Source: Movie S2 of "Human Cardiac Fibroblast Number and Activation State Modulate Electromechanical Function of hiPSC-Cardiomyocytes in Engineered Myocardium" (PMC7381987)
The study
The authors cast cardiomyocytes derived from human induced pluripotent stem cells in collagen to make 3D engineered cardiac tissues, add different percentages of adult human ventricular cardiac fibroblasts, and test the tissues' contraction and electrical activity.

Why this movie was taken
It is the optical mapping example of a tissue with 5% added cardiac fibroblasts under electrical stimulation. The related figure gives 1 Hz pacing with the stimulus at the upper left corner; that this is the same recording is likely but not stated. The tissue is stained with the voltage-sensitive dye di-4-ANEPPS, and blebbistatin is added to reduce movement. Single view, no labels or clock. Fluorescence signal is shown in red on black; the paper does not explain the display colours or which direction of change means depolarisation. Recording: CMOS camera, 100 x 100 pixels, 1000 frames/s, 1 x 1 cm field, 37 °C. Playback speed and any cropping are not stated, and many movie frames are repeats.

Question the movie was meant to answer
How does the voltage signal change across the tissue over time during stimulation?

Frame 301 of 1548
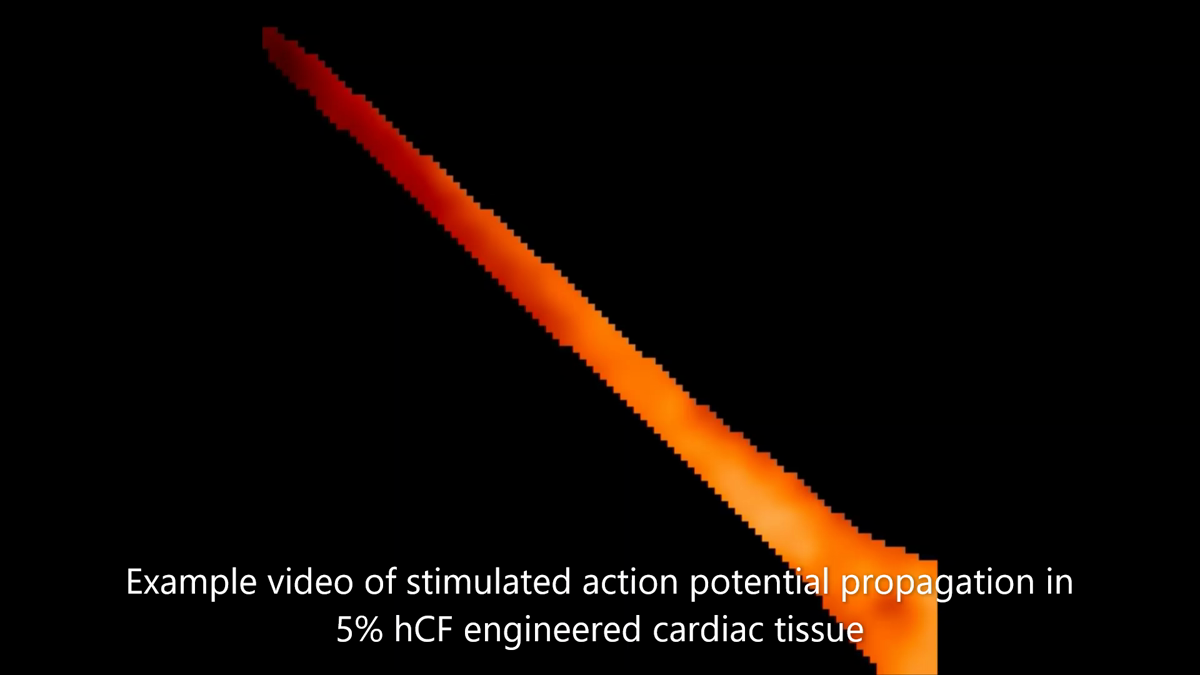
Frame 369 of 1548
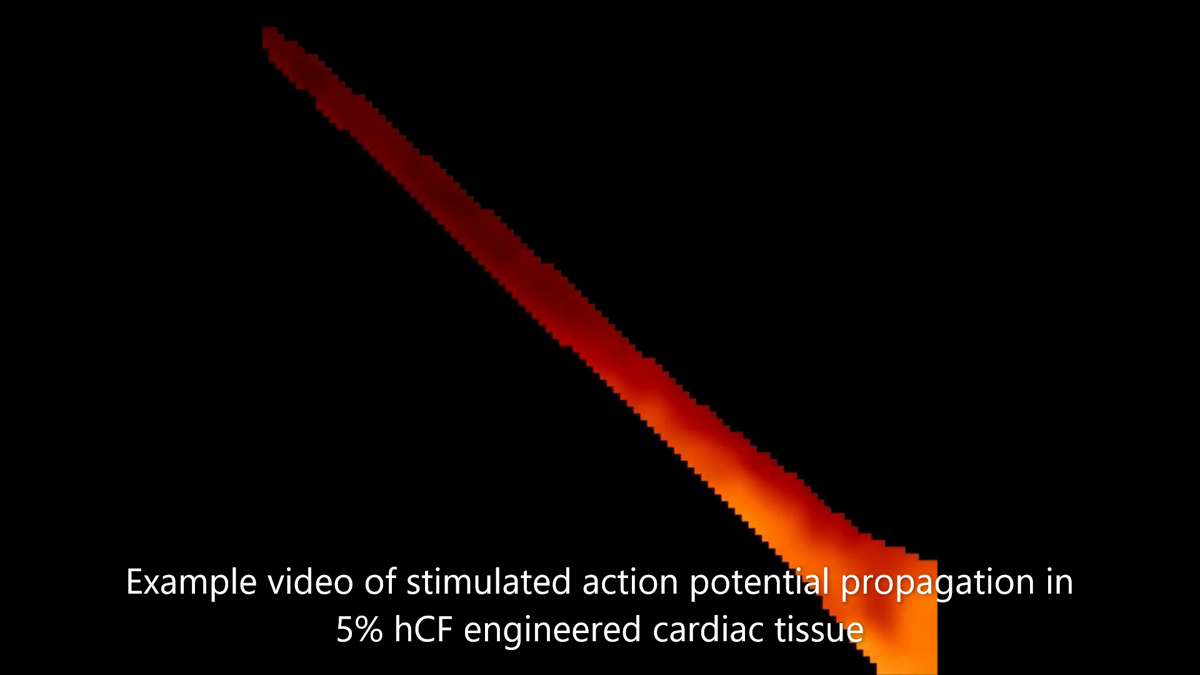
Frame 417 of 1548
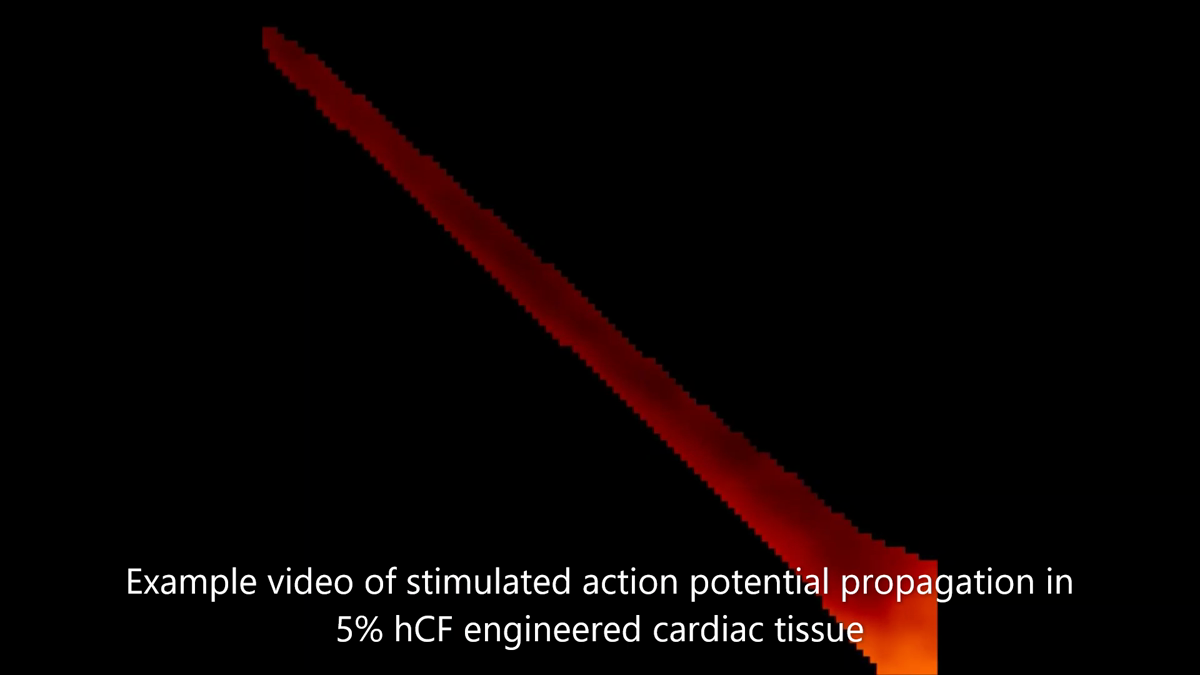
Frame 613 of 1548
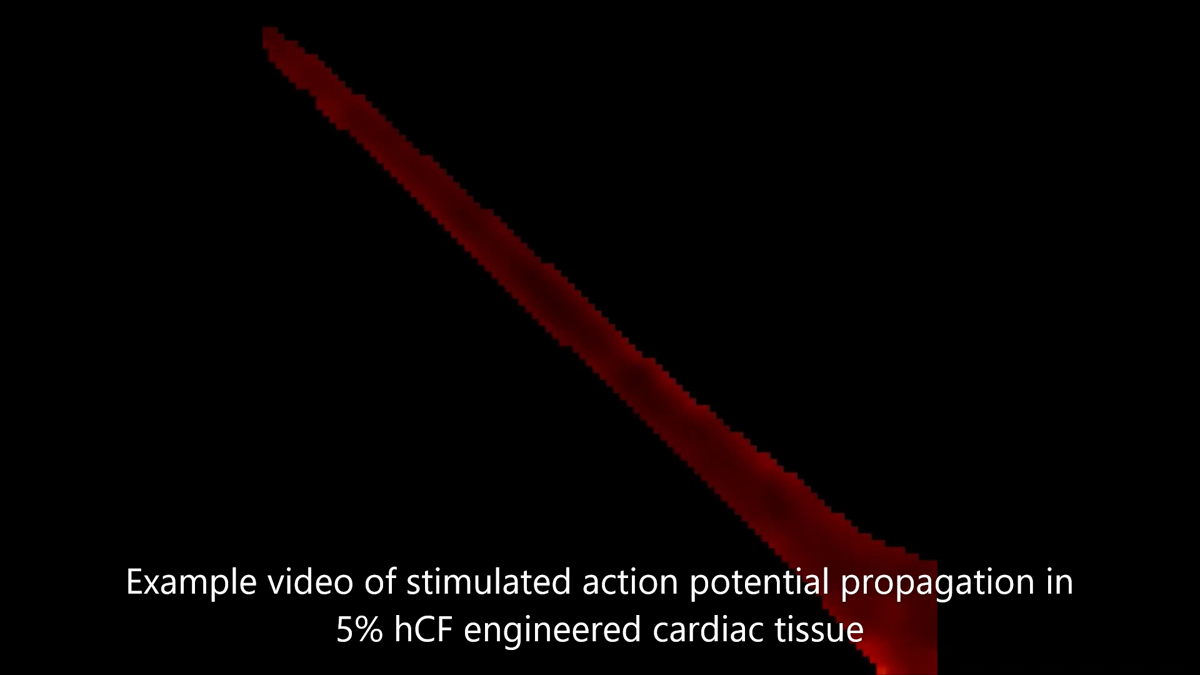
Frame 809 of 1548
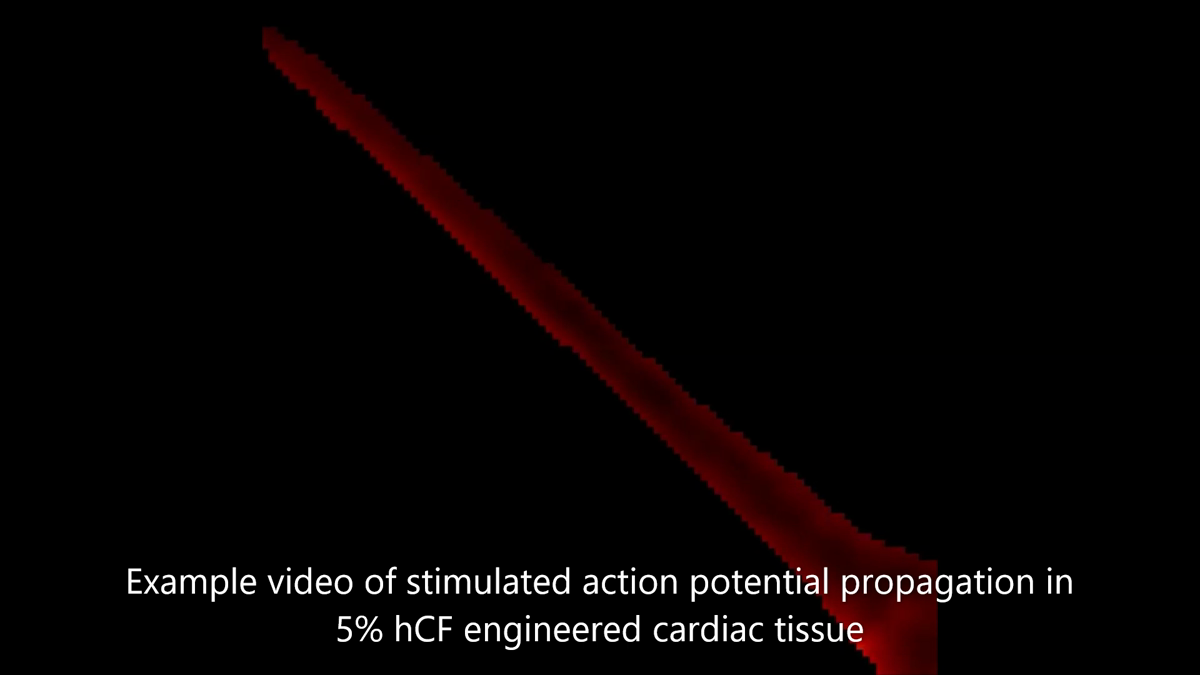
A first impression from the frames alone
The flank that recovers late switches sides between narrow half and neck, in both beats. Seen: in the narrow half one flank stays bright longer (309, 1324, 1333), while in the neck the opposite flank stays bright (353, 369, 1368, 1381). The order is the same in both beats. The baseline swing at rest is not locked to the beat: frames 89 and 1097, or 417 and 1412, are at similar times after the stimulus but tilt opposite ways. A drifting baseline alone therefore explains the repeat poorly. Inference: myocyte alignment or cell mix may twist along the strip and give opposite transverse gradients of action potential duration. Alternatively, the strip may bend or twist in each beat because blebbistatin left some contraction. Activation fronts are nearly perpendicular to the axis, so late activation of one flank does not explain it.

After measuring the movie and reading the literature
Opposite edges of heart strip fade late
In both of the two paced beats recorded from one lab-grown human heart strip, the upper edge fades later along the narrow half and the lower edge fades later toward the wide end, but this recording cannot separate a real difference in electrical recovery from a slight bend or twist of the strip with each beat.

What decides the cause could not be tested here: there is no ratiometric channel, no fully uncoupled control, no pacing from the other end and no second paced tissue. What follows concerns two beats of one strip.

The first reader saw that, as each beat ends, the upper edge stays bright longer in the narrow half and the lower edge longer toward the wide end. This is in the pixels. Without correction, the upper flank recovers later in 8 of 8 narrow segments and the lower in 6 of 6 segments of the far part, in both beats; only the segment at the switch disagrees.

The reader was right that drift alone is a poor explanation. A large swing tilts brightness along the whole strip in unison (97% of resting tilt) and makes up nearly all of the difference between the two beats. Shifting this swing at random, with delays removed, gave the full switch in both beats in 0 of 500 runs, though in at least one beat in 50 of 500; the size in beat 2 alone is unremarkable. With the swing fitted out, the lower flank lags 12-23 ms in segments 9-13, well beyond a null spread of 2-5 ms; the narrow-half lag is smaller (3-15 ms) and weak in beat 2. The wave arrives almost simultaneously across the width.

Whether this is electrical is unsettled. For a bend or twist: the pattern is mostly one global mode of opposite sign in the two halves, delay and amplitude differences go together, and the mode lingers after recovery more than amplitude and delay allow. Motion is known to distort repolarisation while sparing the upstroke, and blebbistatin here only reduced contraction. For real gradients: amplitude plus delay reproduces most of the mode up to about frame 400, the neck transient partly follows local recovery, and the swing itself is not beat-locked then. Against them, a delay fitted on beat 1 did not improve prediction of beat 2. I put motion or optics at about 50% and real gradients at about 40%.

The paper's Figure 4 shows activation across the strip and single-site traces, not recovery across the width; Figure 2 does not map cells by flank. The nearest known result is a lengthwise gradient in engineered tissues. The other voltage movie gives no clean repeat.

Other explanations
1. Real transverse gradients of action potential duration that reverse along the strip (about 40%). For: 14 of 14 segments outside the switch zone keep their sign in both beats, raw; 0 of 500 chance runs match; activation is nearly simultaneous; APD50 in segment 12 is about 227 ms lower and 202 ms upper; delay plus amplitude fits most of the recovery phase. Against: no gain in predicting beat 2, and rank-1 copied from beat 1 did no better (4.89); late excess unexplained; 12-23 ms across 0.57-0.85 mm is steep for coupled tissue (widths; inference). Alignment, cell mix, thickness and end clamp are all untested.

2. Free-running vibration or drift alone (under 5%). Real, enlarges beat 1, and gives a full switch in at least one beat in 10% of chance runs, but in both beats in 0 of 500.

3. Late activation of one flank (under 2%): corrected activation differences at most about 2 ms.

4. Display effects alone (about 5%): colours were linearised, the caption area excluded and recovery normalised per flank; scaling before export is unknown.

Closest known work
PMC13710728 (passages opened) is nearest: optical mapping of human engineered heart tissues; control tissues have a beat-stable APD gradient along the length, longer toward the heads. Same: APD differs with position in a shaft-and-head tissue. Different: lengthwise and field-paced. Left as possibly new: a difference across the width that changes side along the strip, if it is electrical; not found in the passages read.
PMC10952556 (passages opened): small motion distorts repolarisation and APD maps while upstrokes are little affected; hearts, not strips. This would explain the pattern as known artefact.
PMC3792354 (passages opened): geometry and insertion sites alter APD through electrotonic load; rat and pig ventricle.
PMC9901774 (passages opened): 3D microtissues with cardiac fibroblasts; slight motion complicates detection of repolarisation.
PMC6117587 (search listing only): transmural gradients in mouse heart slices.

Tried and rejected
Estimating the swing only from segments at rest or plateau left a gap at frames 298-346; narrower windows made a false jump at frame 333; both were replaced by a joint fit. Cross-prediction of beat 2 did not separate delay from bending (amplitude only 4.13, delay 4.82, free rank-1 4.89, beat 1 copied 5.04). Transverse profile did not either: delay and motion are both linear across the width (|r| = 0.99). In-sample a free global mode explained 88% and delays 71% of the projected signal, but the global mode has more freedom. An argument that the mode simply outlasts recovery was cut back after testing: amplitude plus delay explains most of it until about frame 400. S3 was too vibration-ridden and oblique.

